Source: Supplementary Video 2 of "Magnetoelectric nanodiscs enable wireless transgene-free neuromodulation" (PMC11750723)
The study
The authors make magnetoelectric nanodiscs (about 250 nm wide, Fe3O4–CoFe2O4–BaTiO3), designed to turn magnetic fields into electric polarization, and test whether they can be used to influence neurons in culture and in mice.

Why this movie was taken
It is part of the tests of field settings in culture. Primary rat hippocampal neurons carry nanodiscs on their surface and express the calcium indicator GCaMP6s from a neuronal promoter (green, brighter when calcium rises). They receive 10 s epochs of a constant 220 mT offset field plus a 10 mT alternating field (AMF) whose frequency is varied; the related figure uses 100, 150, 250, 500 and 1,000 Hz, but the order here is not stated. Single panel, after a title card. Imaging was at 1 frame per second; the caption says real time. The printed clock, apparently min:s, reads 03:59 at the end. No scale bar is visible in the frames supplied.

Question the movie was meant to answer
Does neuronal calcium signal change around the field epochs, and does any change depend on AMF frequency?

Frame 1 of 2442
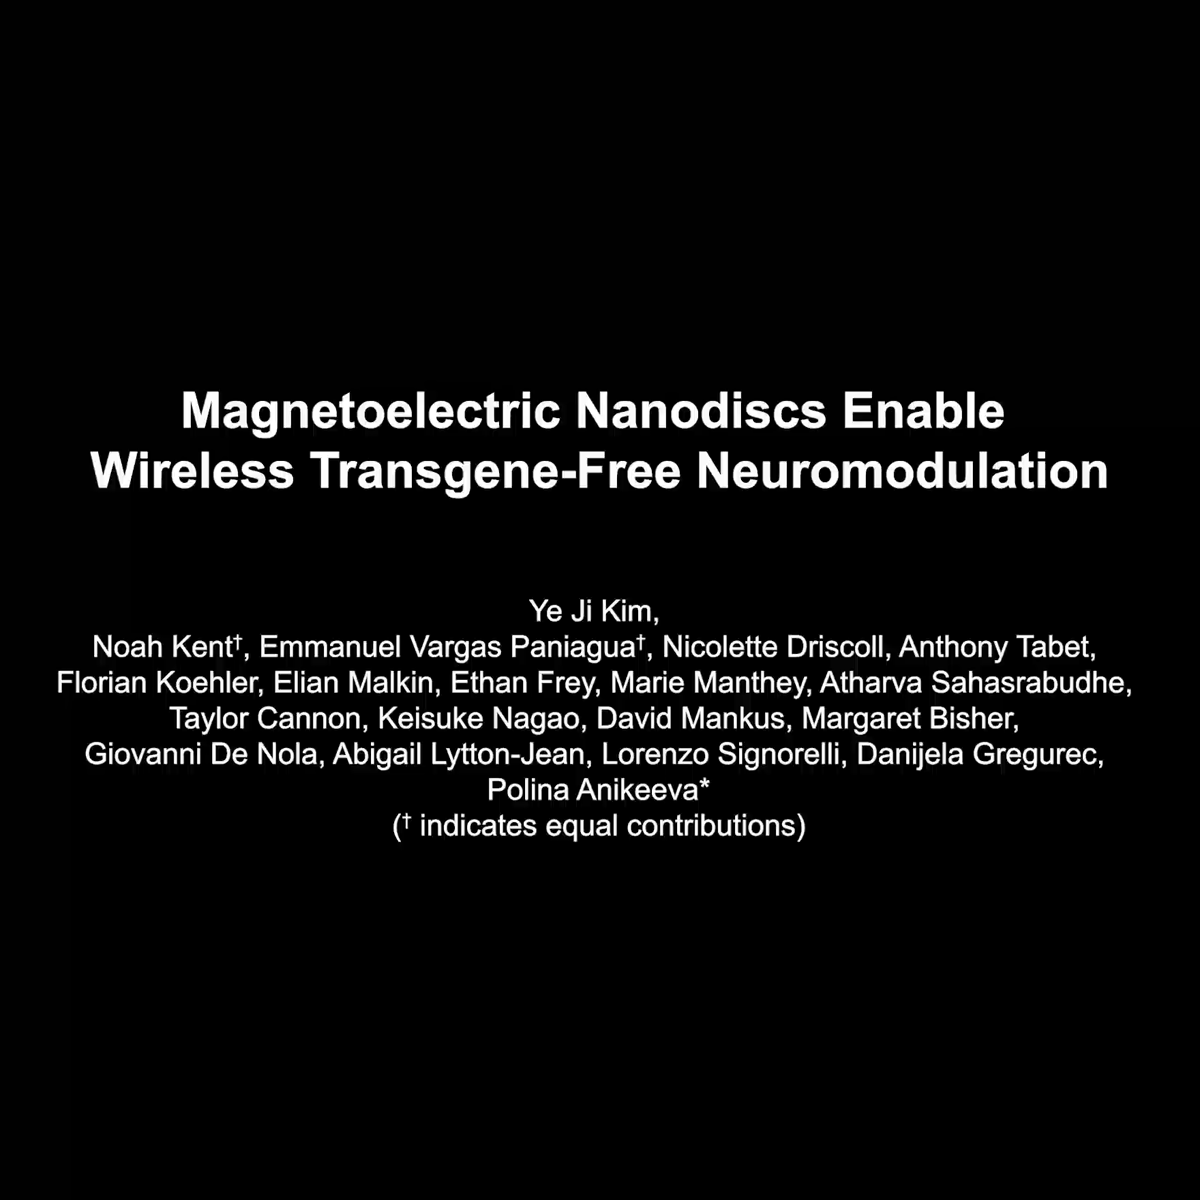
The system is a dish of rat hippocampal neurons, wired together by their own synapses and carrying magnetoelectric nanodiscs on their membranes. At rest, such neurons hold their interior negative; enough depolarization opens voltage-gated sodium channels and fires a spike, which opens calcium channels, while glutamate receptors can admit more calcium. GCaMP6s binds that calcium and brightens, then dims over roughly seconds, so at one image per second it reports bursts of activity rather than single spikes.

In the nanodiscs, the magnetic layers should strain in the field and pass that strain to the piezoelectric BaTiO3 shell, producing a local electric polarization. The experiment asks whether this can depolarize the adjoining membrane enough to recruit its channels, and whether AMF frequency matters. It might, because both the particle's output and the membrane's charging, which takes milliseconds, depend on frequency. Cultured hippocampal networks also burst spontaneously, and synapses can spread activity from a few cells, so timing relative to each epoch will be key; mechanical effects of the particles are another possibility.

No neurons are visible yet: this is the title card, so their baseline calcium and spontaneous activity remain unknown, and its stated conclusion is not evidence from this culture.

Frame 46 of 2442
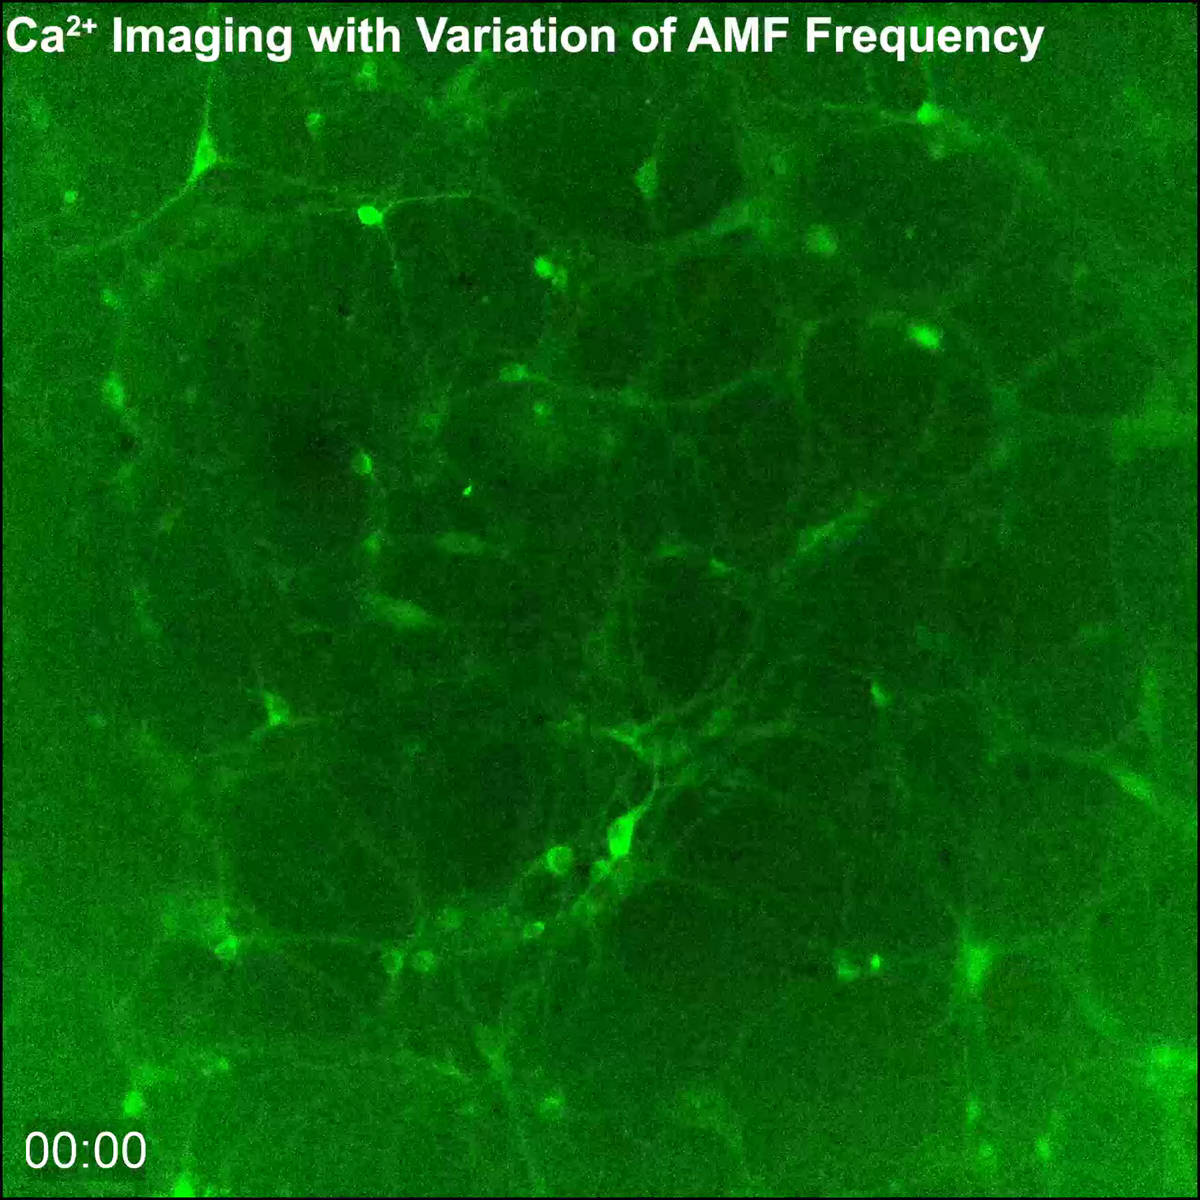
The neurons start the recording as a connected network, with most apparently near resting calcium. Scattered cell bodies send out thin processes that meet and run together in bundles around open areas. These are the routes by which dendrites and axons could pass excitation between cells, so a few depolarized neurons might recruit many, although synapses themselves cannot be resolved here.

GCaMP6s shines strongly in only a minority of somata, such as the tapered neuron near the centre with its process running to a neighbouring branch point. One image cannot say whether these cells hold more calcium or simply express more sensor. A rounded neuron at the upper left is different: its branches are faintly lit as well as its body, so it may already be loaded with calcium. Several rounder cells beside the tapered neuron and along the same bundle have a brighter rim and dimmer middle, probably because the sensor stays in the cytoplasm and out of the nucleus.

The clock reads 00:00 and no field is marked as on, so this is a field-free starting point, though perhaps not a silent one.

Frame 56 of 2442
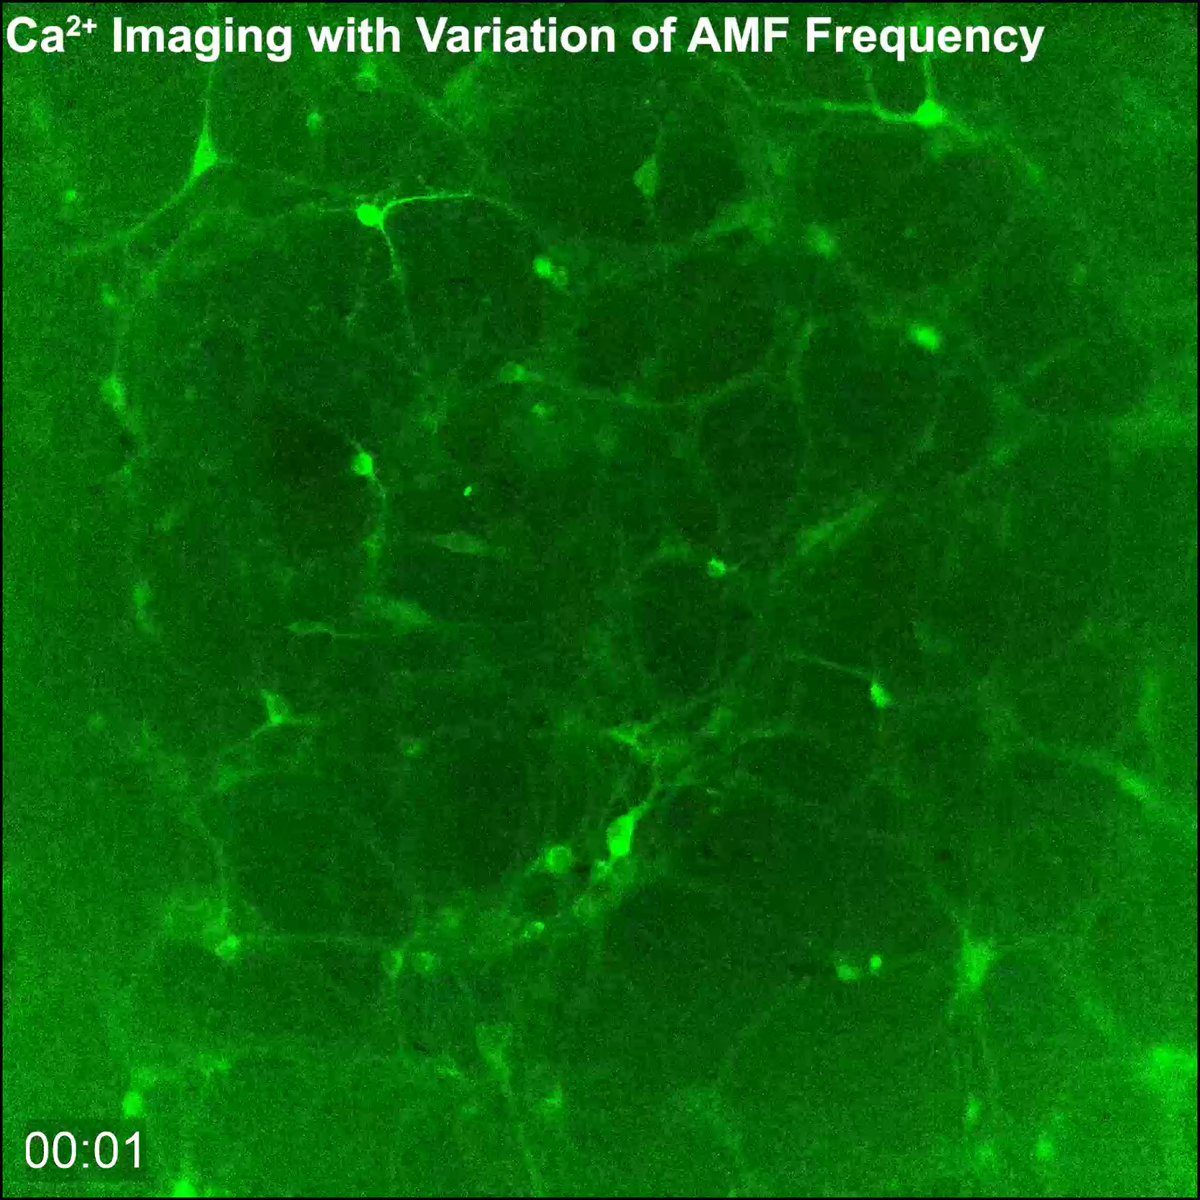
A scattered subset of neurons fires together, with calcium climbing in cell bodies and dendrites by 00:01. GCaMP6s brightens in the rounded neuron at the upper left and along its branches, in the multipolar neuron at the upper right, in one right of centre, and in smaller cells between them, several of which now reveal processes that were barely visible. The simplest reading is that spikes spread into the dendrites and opened voltage-gated calcium channels there, with synaptic glutamate receptors possibly adding calcium.

The rounded upper-left cell already had faintly lit branches at 00:00, so the burst was probably under way as recording began. The large triangular neuron beside it, the tapered central neuron and most of its rounded neighbours hardly change, which argues against a uniform change in illumination or focus.

Because the active cells lie far apart, shared synaptic drive is plausible, though one image per second cannot show who fired first. No field is marked as on, so this is spontaneous activity, and later responses must be judged against a baseline that is not silent.

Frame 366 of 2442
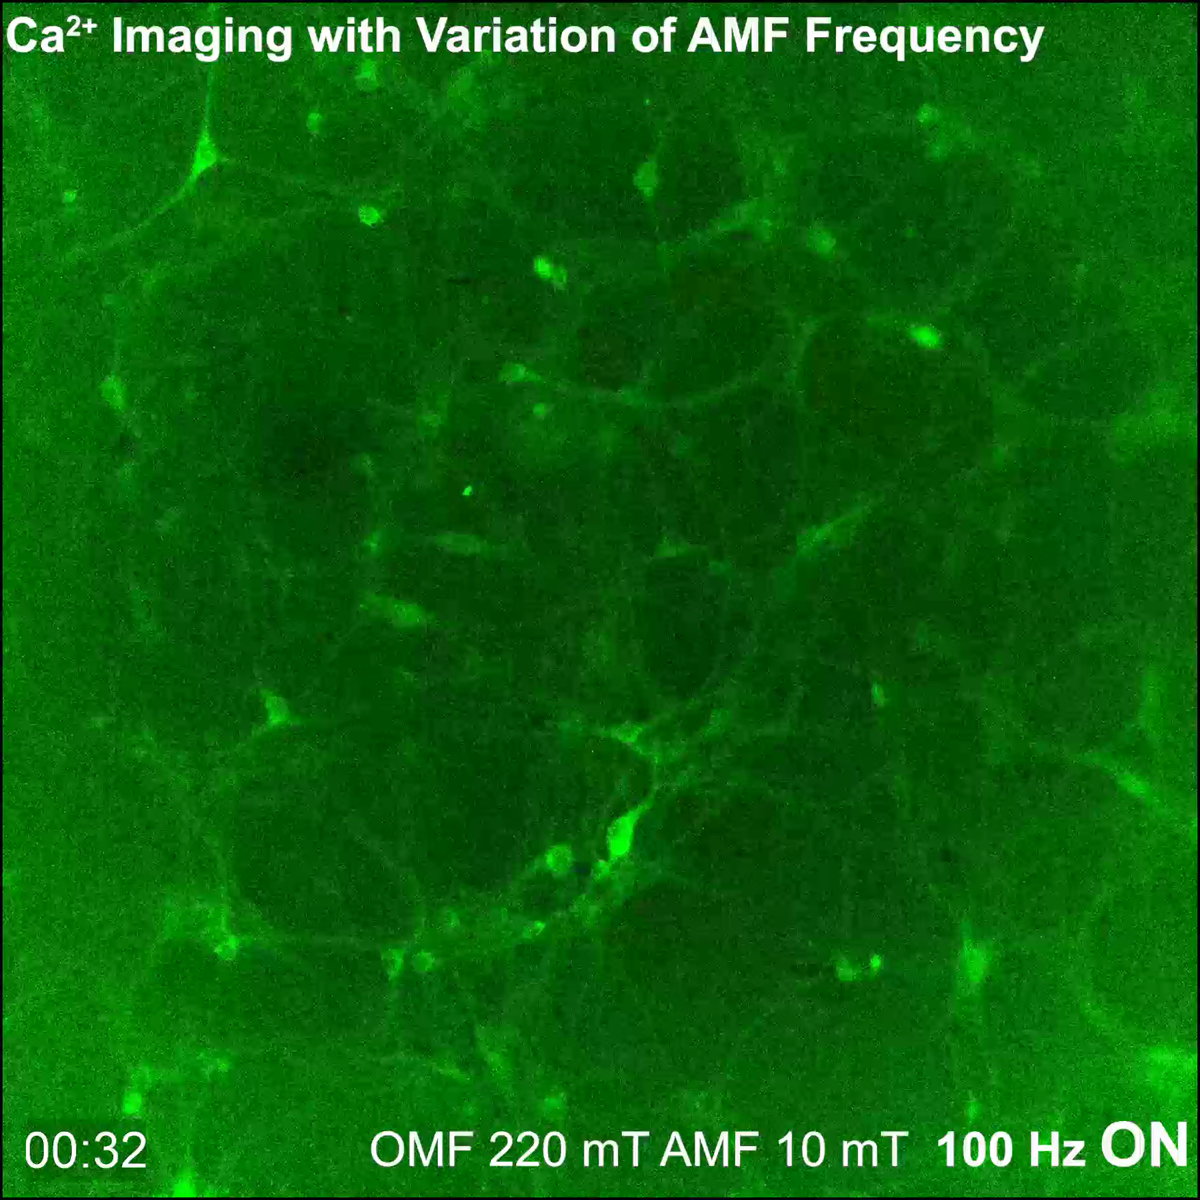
The neurons that fired together have returned to rest, and the network shows no clear response yet to the first field epoch. By 00:06 GCaMP6s has faded from the dendrites of the rounded upper-left neuron and the multipolar cell at the upper right has lost most of its gain, while the rounded body takes about ten seconds to settle. In other neurons, calcium pumps and sodium–calcium exchange clear such a load within seconds, with the slow sensor lagging behind. This reversal supports a true calcium transient over a focus change.

No new burst starts in any second up to 00:32. The tapered central neuron stays bright throughout, so it probably has more sensor or chronically raised calcium, rather than being caught mid-burst.

The 100 Hz field comes on during 00:30, yet at 00:32 these cells remain dim. Any nanodisc-driven depolarization may still be below spike threshold, or may need longer to build; the rest of the epoch must decide.

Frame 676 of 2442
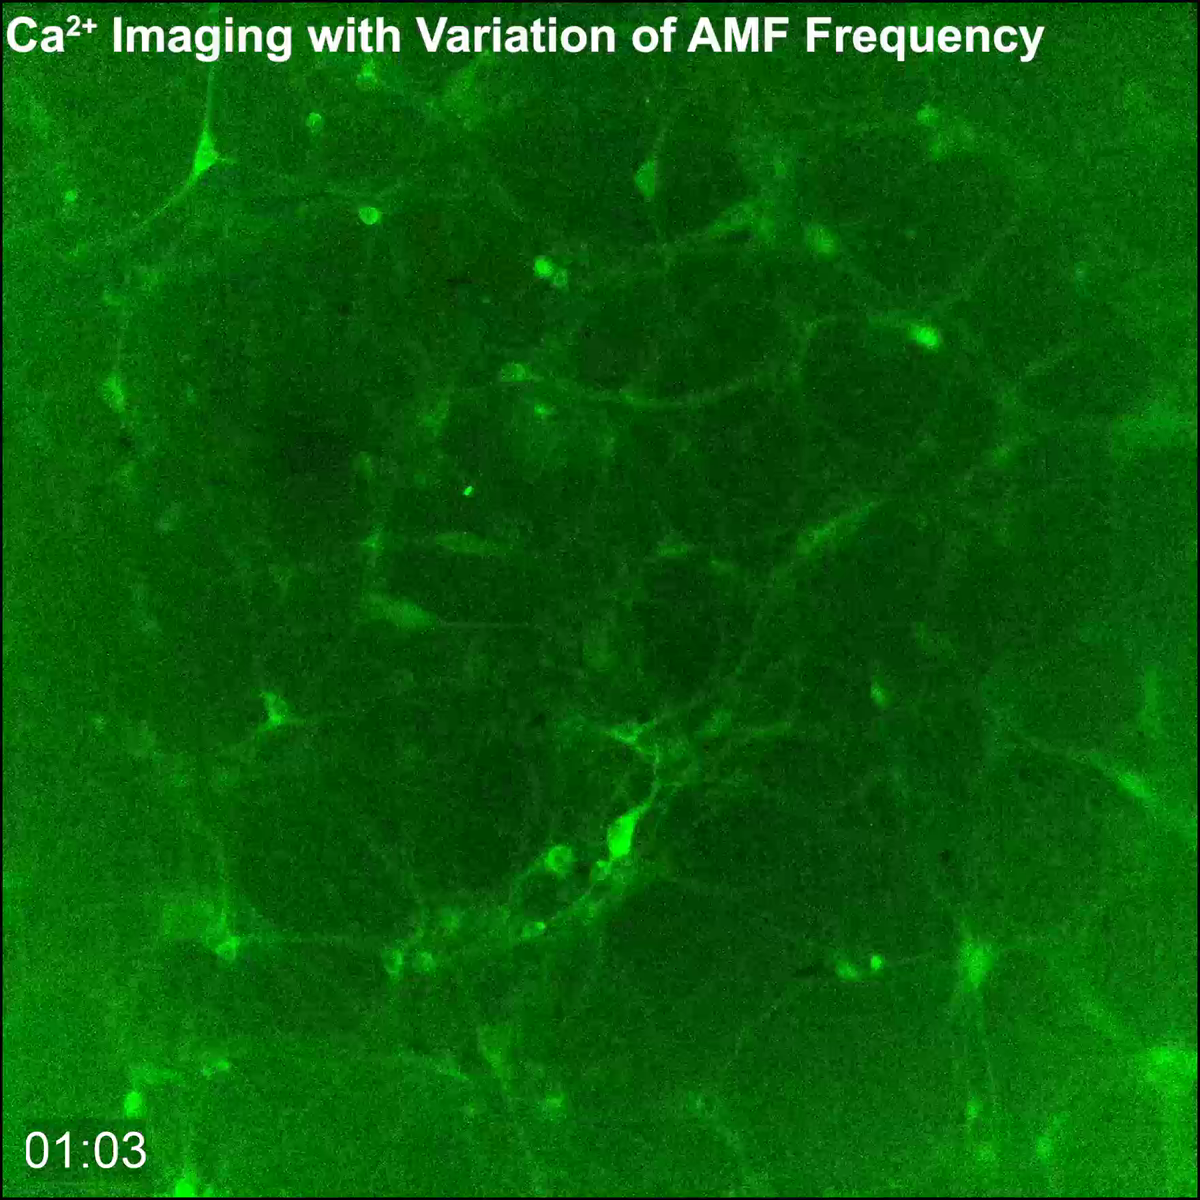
Two neurons fire together during the 100 Hz epoch, but the rest of the network does not follow. At 00:34–00:35, about four seconds after the field comes on, GCaMP6s rises in the upper-right multipolar cell and in a small cell among the central processes, then fades in both over about five seconds. The upper-right cell fires again alone at 00:43–00:44, about three seconds after the field ends at 00:40. Both cells had joined the burst at 00:01, so they are probably among the more excitable members of the culture, and their simultaneous onset across the field suggests shared synaptic drive.

This could be a weak nanodisc-driven event, with the easiest cells to excite crossing threshold first. The second, field-free firing of one of them fits spontaneous activity as well. The other cells that burst together earlier stay near rest to 01:03.

The 220 mT offset plus the slow 10 mT oscillation therefore does not bring many cells to spiking here. Membranes can follow 10 ms cycles reasonably well, so their filtering is probably not the main limit; ions in the medium may screen a slowly cycling polarization. Subthreshold depolarization would escape GCaMP6s.

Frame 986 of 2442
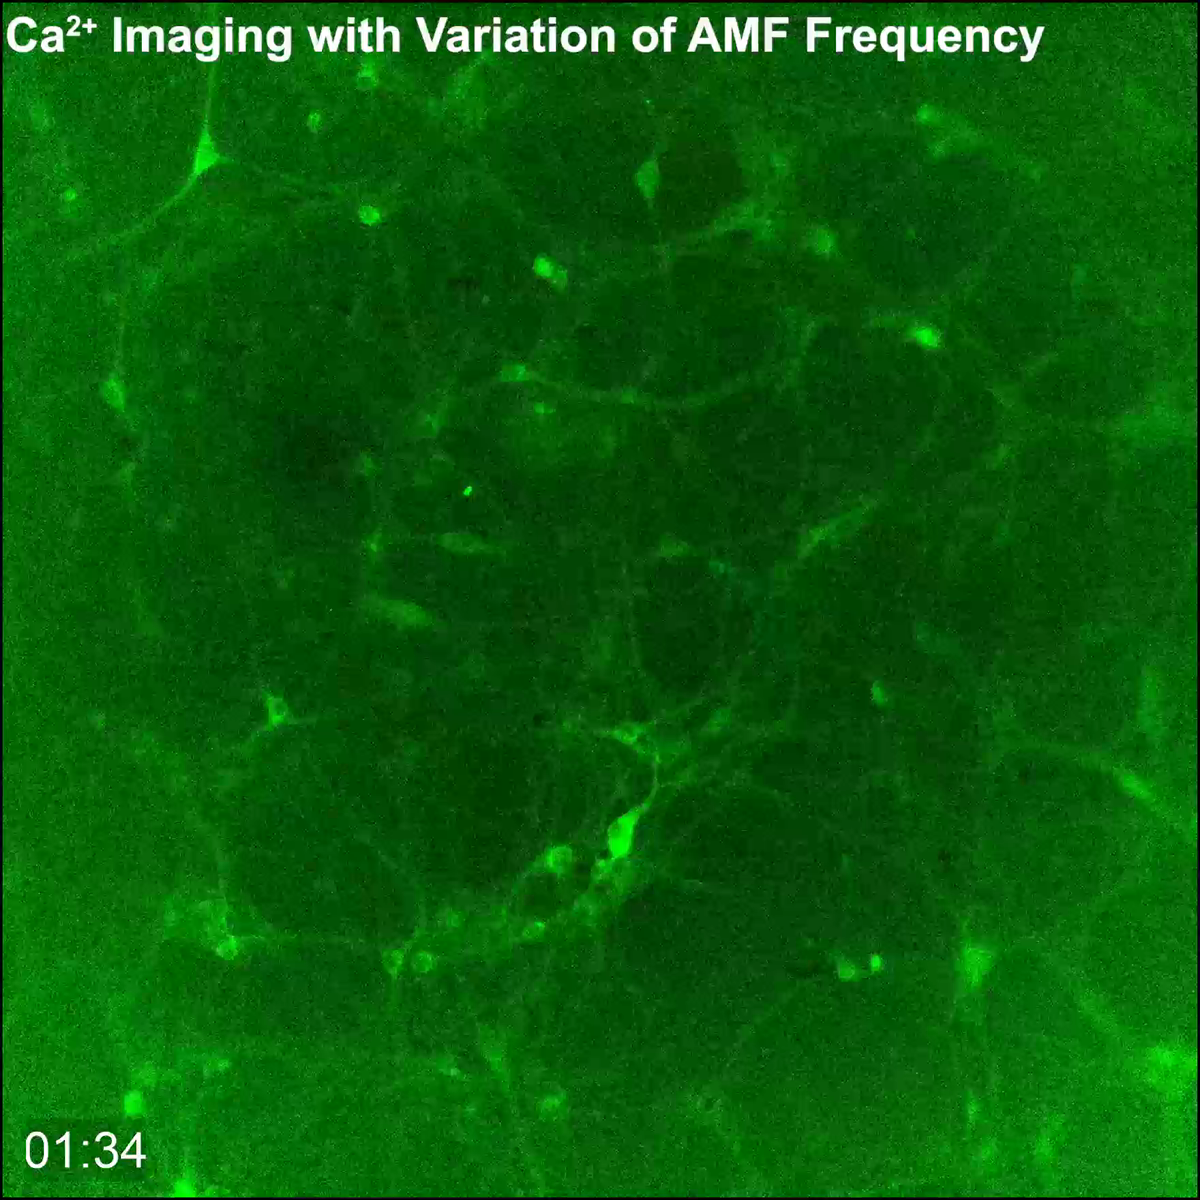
The neurons pass through the 150 Hz epoch in silence. GCaMP6s stays at its earlier level in cell bodies and processes in every second from 01:04 to 01:34, including the whole epoch (01:10–01:20) and the fourteen seconds after it. The cells that burst together at the start remain dim, as do the two that fired during 100 Hz, and the tapered central neuron keeps its steady brightness.

A burst at any point should have left signal in the next image, because this sensor decays over seconds. Single spikes might still be missed, as would subthreshold depolarization.

This quiet epoch suggests that the 220 mT offset, common to all settings, does not by itself excite many cells or disturb the calcium readout. If the nanodiscs do polarize here, the current they drive is probably still too small or too short-lived to bring most membranes to threshold. The early burst showed that some of these cells can fire, so silence is unlikely to mean they are simply inexcitable.

